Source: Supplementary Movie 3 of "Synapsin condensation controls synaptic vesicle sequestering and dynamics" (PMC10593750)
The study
The authors examine how synapsin 1, an abundant synaptic vesicle-associated protein, relates to the clustering, motion and release of synaptic vesicles, using reconstituted condensates and cultured mouse hippocampal neurons.

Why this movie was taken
It is an example of the live assay for vesicle release. A cultured neuron is depolarised with high potassium chloride (90 mM). Left panel: synaptophysin-pHluorin, a pH-sensitive GFP inside the vesicle lumen, dim at acidic pH and brighter at neutral pH, as when a vesicle fuses with the plasma membrane. Right panel: mScarlet-synapsin 1, apparently in the same stretch of neurite. Both are in false colour (left: blue-purple low, yellow-white high; right: dark red low, yellow-white high). The assay was imaged by spinning-disc confocal. The printed clock runs from 0 to 244 s, about 1 s per distinct frame. Scale bars 10 µm. The genotype (wild-type or synapsin triple knock-out) and the moment KCl is added are not stated for this movie.

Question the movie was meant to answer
How do the two signals behave, in brightness and distribution along the neurite, when the neuron is depolarised?

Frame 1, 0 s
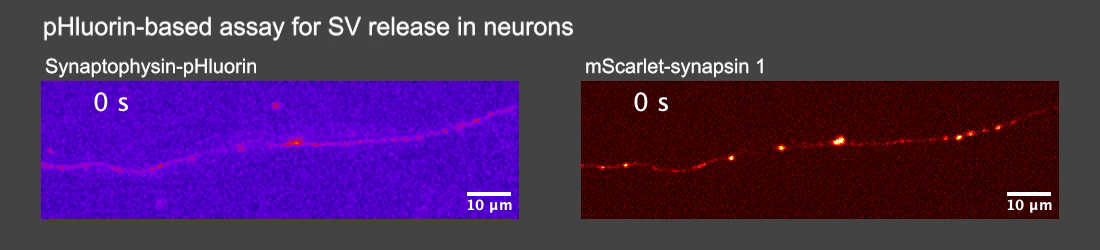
This thin neurite is most likely an axon carrying en passant presynaptic boutons, each packed with synaptic vesicles. Synapsin 1 binds the cytosolic face of vesicles and helps hold them in a reserve cluster. Inside each vesicle, a proton pump keeps the lumen acidic, which powers transmitter loading and quenches the synaptophysin-pHluorin facing it. High potassium should depolarise the membrane and open voltage-gated calcium channels. The calcium that enters triggers fusion, exposing pHluorin to the neutral medium until endocytosis and reacidification quench it again. In other work, strong activity also leads to synapsin phosphorylation and its dispersal from boutons, so the two reporters together test release and cluster integrity.

The axon appears to be at rest, with most vesicles still acidic: pHluorin is barely above background along the shaft and only modestly higher at a few spots, the strongest matching the largest synapsin cluster. This faint signal probably comes from synaptophysin already on the plasma membrane, plus incomplete quenching. Synapsin, by contrast, is concentrated in discrete, unevenly spaced puncta joined by a weak axonal signal, as expected for clustered vesicle pools with some synapsin free or on vesicles between boutons. Low pHluorin therefore does not mean few vesicles; it means few have their lumen exposed.

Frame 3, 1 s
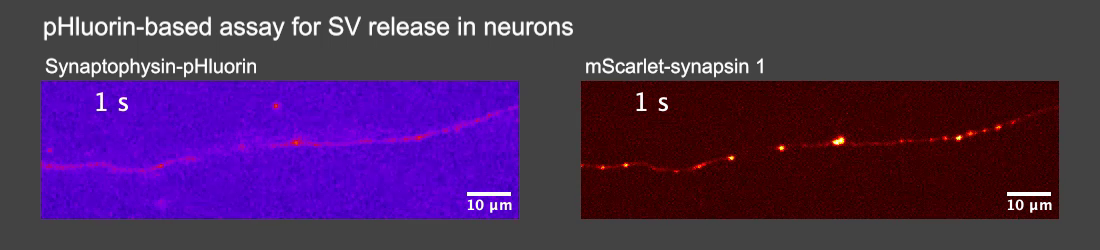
The axon is still at rest: no bouton shows a sustained rise in pHluorin, so the vesicle pools remain largely acidic and unfused. Synaptophysin-pHluorin looks slightly stronger at one spot, which lines up with a synapsin cluster in the group of closely spaced boutons. Elsewhere on the shaft it wavers up or down by similar small amounts. A few vesicles fusing spontaneously could give such a blip, but so could noise at this low signal, and one time point cannot tell them apart. Depolarisation with high potassium would be expected to raise many boutons together and keep them raised, and that is not seen here.

Synapsin 1 keeps the same clusters in the same places, with no sign of spreading into the axon between them. The vesicle clusters therefore appear intact, giving a baseline for judging later release or dispersal.

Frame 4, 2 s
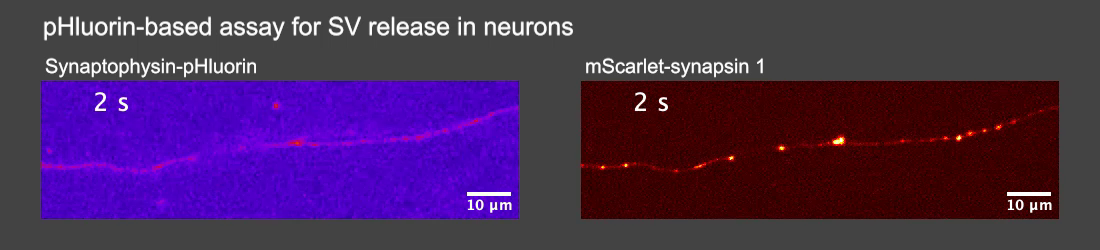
The axon remains at rest, with its vesicles still mostly acidic and no bouton showing a sustained rise in synaptophysin-pHluorin. The slightly stronger spot in the group of closely spaced boutons has already fallen back to about the level of its neighbours, while other points on the shaft are marginally up or down. This weakens the idea that spontaneous fusion caused the blip. In other work on hippocampal boutons, retrieval and reacidification usually take several seconds or more, so a fused vesicle's signal would tend to outlast one second, although synaptophysin spreading along the plasma membrane or a very brief fusion could shorten it. Noise at this low signal is the simpler explanation.

Synapsin 1 stays in the same clusters, including the large one, with no gain in the axon between them. There is thus still no sign that depolarisation has reached the release machinery or loosened the vesicle pools.

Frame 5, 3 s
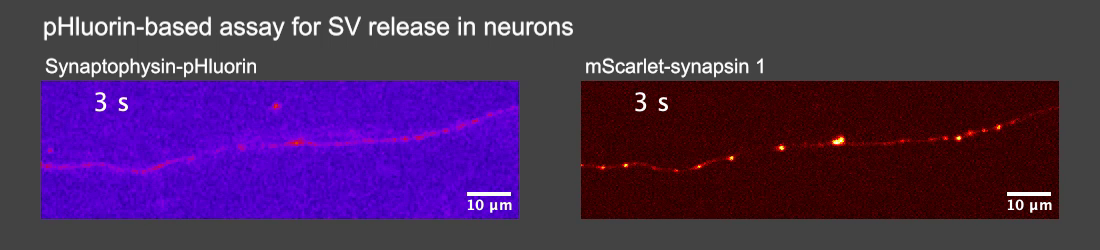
The axon shows no clear release response yet, and its vesicle pools still appear mostly acidic. Synaptophysin-pHluorin is marginally stronger at a few spots that line up with synapsin clusters, including the bouton next to the largest cluster and part of the closely spaced group. Other stretches of the shaft are level or slightly weaker. These differences are no larger than the earlier flicker, so they do not establish fusion. Their match to boutons is what scattered spontaneous release would produce, but boutons also hold more of the reporter, so residual fluorescence could simply stand out there. A real rise should persist or build over the next few seconds, because fused vesicle protein usually takes longer than that to be retrieved and reacidified.

Synapsin 1 remains in the same clusters without a clear gain between them, so the vesicle pools show no sign of dispersing.

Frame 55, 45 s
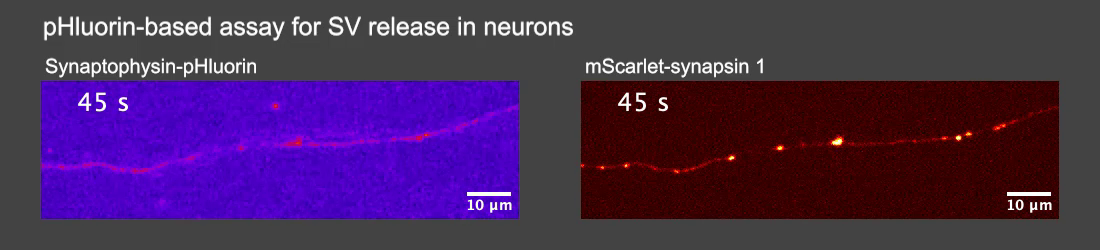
The axon still shows no general release response, but it has been exchanging small vesicle clusters between neighbouring sites. Across the dim stretch from the largest cluster, a synapsin punctum shifted about 3 µm in 1 to 2 s near 5 s, splitting in two, and part of it shifted about 2 µm further near 44 s. A weak synaptophysin-pHluorin spot made the first move with it, and pHluorin also rose where the second ended, so vesicle membrane carrying both reporters probably moved. In the closely spaced group, a small synapsin punctum disappeared near 19 s as its neighbour became brighter, which suggests merging, and the next bouton outward loosened into an elongated pair. Faint puncta on the shaft between the largest cluster and this group also faded. The largest clusters stayed in place. Other hippocampal cultures share mobile vesicle packets between boutons in this way (PMC2908741).

The modestly stronger pHluorin spot in the group drifted about 2.5 µm to its present place beside the enlarged punctum between about 15 and 28 s. Arriving membrane with residual fluorescence therefore explains it better than local fusion. Most other boutons remain dim and synapsin has not spread along the shaft, so effective depolarisation has probably not yet occurred.

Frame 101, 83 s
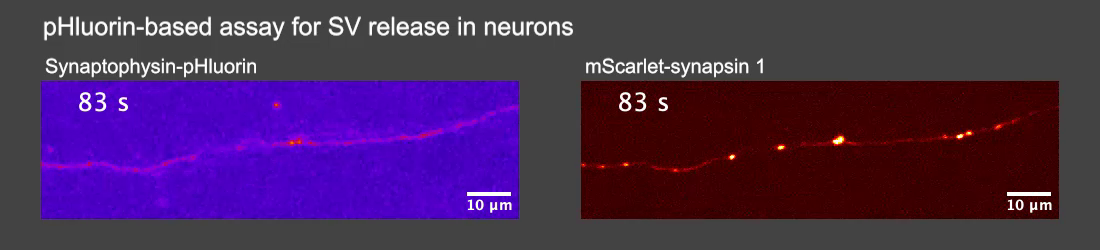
The axon still shows no general release response, and its few pHluorin changes are local. At the largest vesicle cluster, synaptophysin-pHluorin has crept up slightly since 45 s and stays so over several seconds, while synapsin there keeps its place and shows no clear gain. A few vesicles fusing spontaneously, or more reporter held on the surface membrane, could explain this. High-potassium depolarisation would be expected to recruit many boutons, and most others remain dim.

Small vesicle packets keep merging and moving while the main clusters hold. The elongated synapsin pair closed into one compact punctum near 54 s, and at about 65 to 68 s a small punctum appeared between it and the closely spaced group, nearing the group before it was lost from view. The two innermost bright boutons of that group now hold more synapsin than at 45 s, yet the stronger pHluorin there flickered and had faded by about 80 s. The membrane that brought the fluorescence may have been reacidified, or exposed reporter may have spread along the surface. Synapsin has not dispersed into the shaft.

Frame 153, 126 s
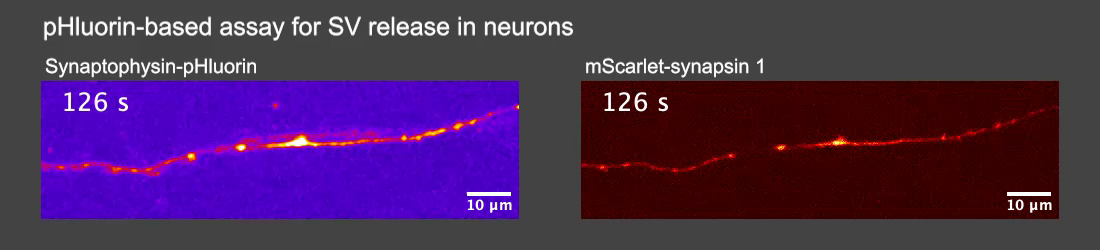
The axon has now mounted a general release response, so effective depolarisation most likely arrived just before 90 s. Synaptophysin-pHluorin first rose at about 89 to 90 s at the largest cluster and at the two boutons flanking the dim stretch, and most other boutons followed by about 96 s. Many boutons neared full brightness within 10 s of starting, while the largest cluster climbed for longer. Calcium entry has probably driven many vesicles to fuse, exposing the reporter faster than retrieval and reacidification can quench it. The shaft beside the largest cluster brightened later, reaching half its rise at about 110 to 115 s, which fits released vesicle protein spreading out from boutons, although fusion between boutons could add to it. An isolated spot off the axon has not brightened, which argues against a general imaging change.

Synapsin 1 disperses at nearly the same moment: many boutons lose about half or more of their signal, mostly within a few seconds of the pHluorin rise, with no consistent leader between the reporters at this resolution. On the shaft beside the largest cluster synapsin more than triples, and reaches half its gain several seconds or more before pHluorin there. Because synapsin summed along the axon does not fall, dispersal rather than bleaching explains the dimmer puncta. Calcium-dependent phosphorylation, known from other work to go with synapsin leaving boutons for the shaft (PMC4705275), is a likely cause. The largest cluster is still bright, and the bouton between it and the dim stretch has regained much of what it lost.

A faint neighbouring process without clear synapsin also brightened about threefold in pHluorin between 110 and 126 s. It may be a second axon releasing later.

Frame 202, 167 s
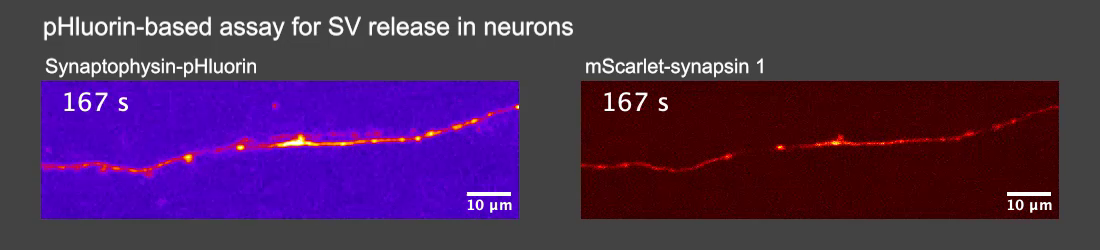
The axon remains in its release state, with no general return toward rest about 40 s after the previous view. Synaptophysin-pHluorin stays high along the shaft and at the largest cluster, so much of the vesicle protein still faces a neutral environment. If potassium remains high, continuing fusion probably offsets retrieval; slow or overloaded endocytosis would look the same.

The response is being redistributed. The bouton between the largest cluster and its dim neighbouring stretch has lost about a third of its pHluorin, and the elongated boutons beyond the shaft have narrowed, while the shaft beside the largest cluster has gained slightly and shows small bright spots. Local retrieval, membrane spread or vesicle movement could each contribute.

Synapsin 1 has not lastingly reassembled. The bouton across the dim stretch regained a compact punctum from about 138 to 153 s and had lost it again by 167 s, so some reclustering or passing vesicles may compete with dispersal. The largest cluster has dimmed further while signal persists along the adjoining shaft. Bleaching was too slow to notice before stimulation, so it probably explains only part of this loss. The faint neighbouring process, already brightened, has dimmed slightly between spots and become more clearly beaded in pHluorin without clear synapsin, perhaps through local accumulation or swelling.

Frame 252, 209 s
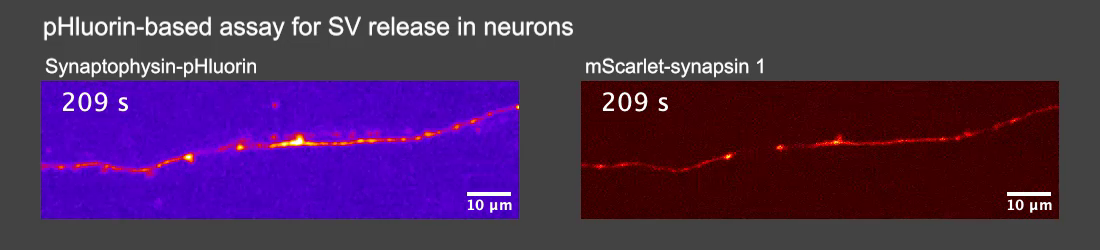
The axon is still in its release state, but the response is now declining unevenly. Along the segment beyond the shaft, boutons hold less synaptophysin-pHluorin than at 167 s and stay dimmer over several seconds, and the largest cluster has also lost about a tenth. Retrieval and reacidification probably outpace new fusion, as releasable vesicles run down or calcium channels inactivate, though spread of surface reporter or bleaching could contribute. The bouton across the dim stretch has not dimmed, which argues against uniform bleaching.

Movement explains part of the pattern. Between about 201 and 204 s a pHluorin-bright packet left the bouton at the shaft's far end and travelled roughly 7 µm toward the largest cluster, leaving that bouton dimmer and adding a bright spot to the shaft. Its brightness suggests membrane not yet reacidified, perhaps retrieved in bulk, and so fast a move suggests motor-driven transport.

Synapsin 1 has again become more concentrated at the bouton across the dim stretch from the largest cluster, where pHluorin also remains high. Some synapsin may be rejoining vesicles there, or vesicles carrying it may have gathered. The adjoining shaft keeps much of its synapsin signal, so there is no general return to the resting clusters. The faint neighbouring process remains beaded in pHluorin without clear synapsin, so that change was not transient.

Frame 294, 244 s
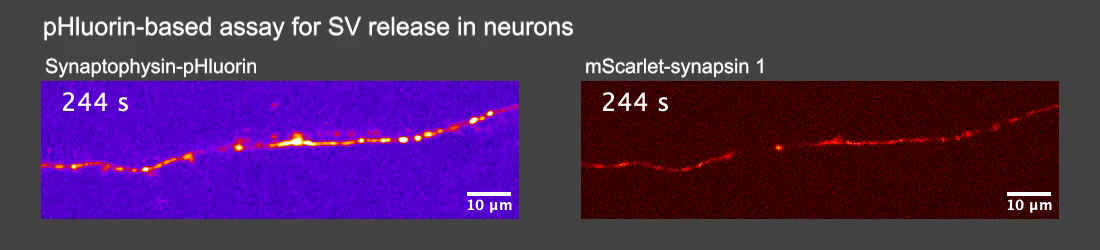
The axon kept winding down until 243 s, then many boutons abruptly exposed more reporter. Synaptophysin-pHluorin faded further along the thinner segments and at the largest cluster, so retrieval and reacidification probably outpaced fusion, with bleaching perhaps contributing. At about 215 to 219 s a pHluorin-bright packet entered from the far end of the axon, travelled about 7 µm toward the closely spaced boutons, and faded within a few seconds of stopping, as membrane being reacidified or dispersed would.

Within about 1 s at the end, summed pHluorin then rose by about half, mostly at a chain of discrete boutons on both sides of the largest cluster. The axon did not shift, and the isolated off-axis spot and faint neighbouring process did not brighten comparably, which argues against a uniform imaging change. A new burst of calcium-driven fusion could do this. So could sudden neutralisation of vesicles that were still acidic, for instance by ammonium chloride, often added at the end of such assays but not mentioned here. The neutralisation reading fits the speed and the reach along the whole axon, but one time point cannot separate these causes or show persistence.

Synapsin 1 shows no matching jump and is generally dimmer than at 209 s, through further spread, bleaching or both. Its gain at the bouton across the dim stretch has reversed, and pHluorin there fell with it, so that was not lasting reclustering and vesicles may have left. The bouton nearer the largest cluster retains a compact punctum.

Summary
This axon stores synaptic vesicles in boutons, where synapsin 1 on their outer face helps hold them together. An acidic lumen quenches synaptophysin-pHluorin until fusion exposes it.

From 0 to 83 s most vesicles stayed acidic. The main synapsin clusters held their places while small puncta moved and merged, at times carrying pHluorin, which otherwise rose only slightly at the largest cluster. Effective depolarisation probably arrived just before 90 s: pHluorin rose at most boutons between 89 and 96 s, and synapsin left many boutons within a few seconds of that. The shaft beside the largest cluster filled first with synapsin, then with pHluorin. Calcium-driven fusion and synapsin release from vesicles, known from other work, would explain this.

The state persisted at 167 s. By 209 s, and until 243 s, pHluorin declined unevenly, probably because retrieval and reacidification outpaced fusion, with possible bleaching, while two bright packets moved along the axon. At 244 s many boutons abruptly brightened, from unknown cause. Synapsin had not returned to its resting clusters.

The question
Largely yes for this axon. On depolarisation pHluorin rose severalfold at boutons and later along the shaft. Synapsin fell by about half or more at many boutons and more than tripled on the shaft beside the largest cluster. Synapsin summed along the axon did not fall from 83 to 126 s and hardly changed before stimulation, so the early loss from boutons is redistribution rather than bleaching; bleaching may add to the slow later decline. Synapsin remained partly clustered at some boutons through 244 s.

At boutons neither signal led consistently at about 1 s resolution. With one axon, no stated genotype or KCl time, and no unstimulated control, the movie cannot show that synapsin dispersal causes release.

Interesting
Synapsin dispersal differed between boutons. The two innermost bright boutons of the closely spaced group lost about three quarters of their peak signal by 126 s, whereas the bouton between the largest cluster and the dim stretch kept about two thirds or more for most of the time, and the bouton across that stretch regained a punctum twice, near 145 and 210 s, before losing it. Local calcium, kinase activity or vesicle binding might differ. I am fairly confident of the pattern, not the cause; calcium imaging and phosphosite-mutant synapsin would test it.

The abrupt pHluorin jump at 244 s, without a matching synapsin change, could be neutralisation of still-acidic vesicles or a new fusion burst. The jump is clear, but it rests on one time point. Longer recording, a logged solution protocol and bafilomycin or ammonium chloride controls would separate these.

A faint neighbouring process brightened about threefold in pHluorin between 110 and 126 s, some 20 s after the main axon, and then became beaded, without clear synapsin. It could be a second axon expressing little mScarlet-synapsin and releasing late, or a swelling process with surface synaptophysin. I am confident that it brightened, not of its identity; a membrane marker and staining for endogenous synapsin would help.

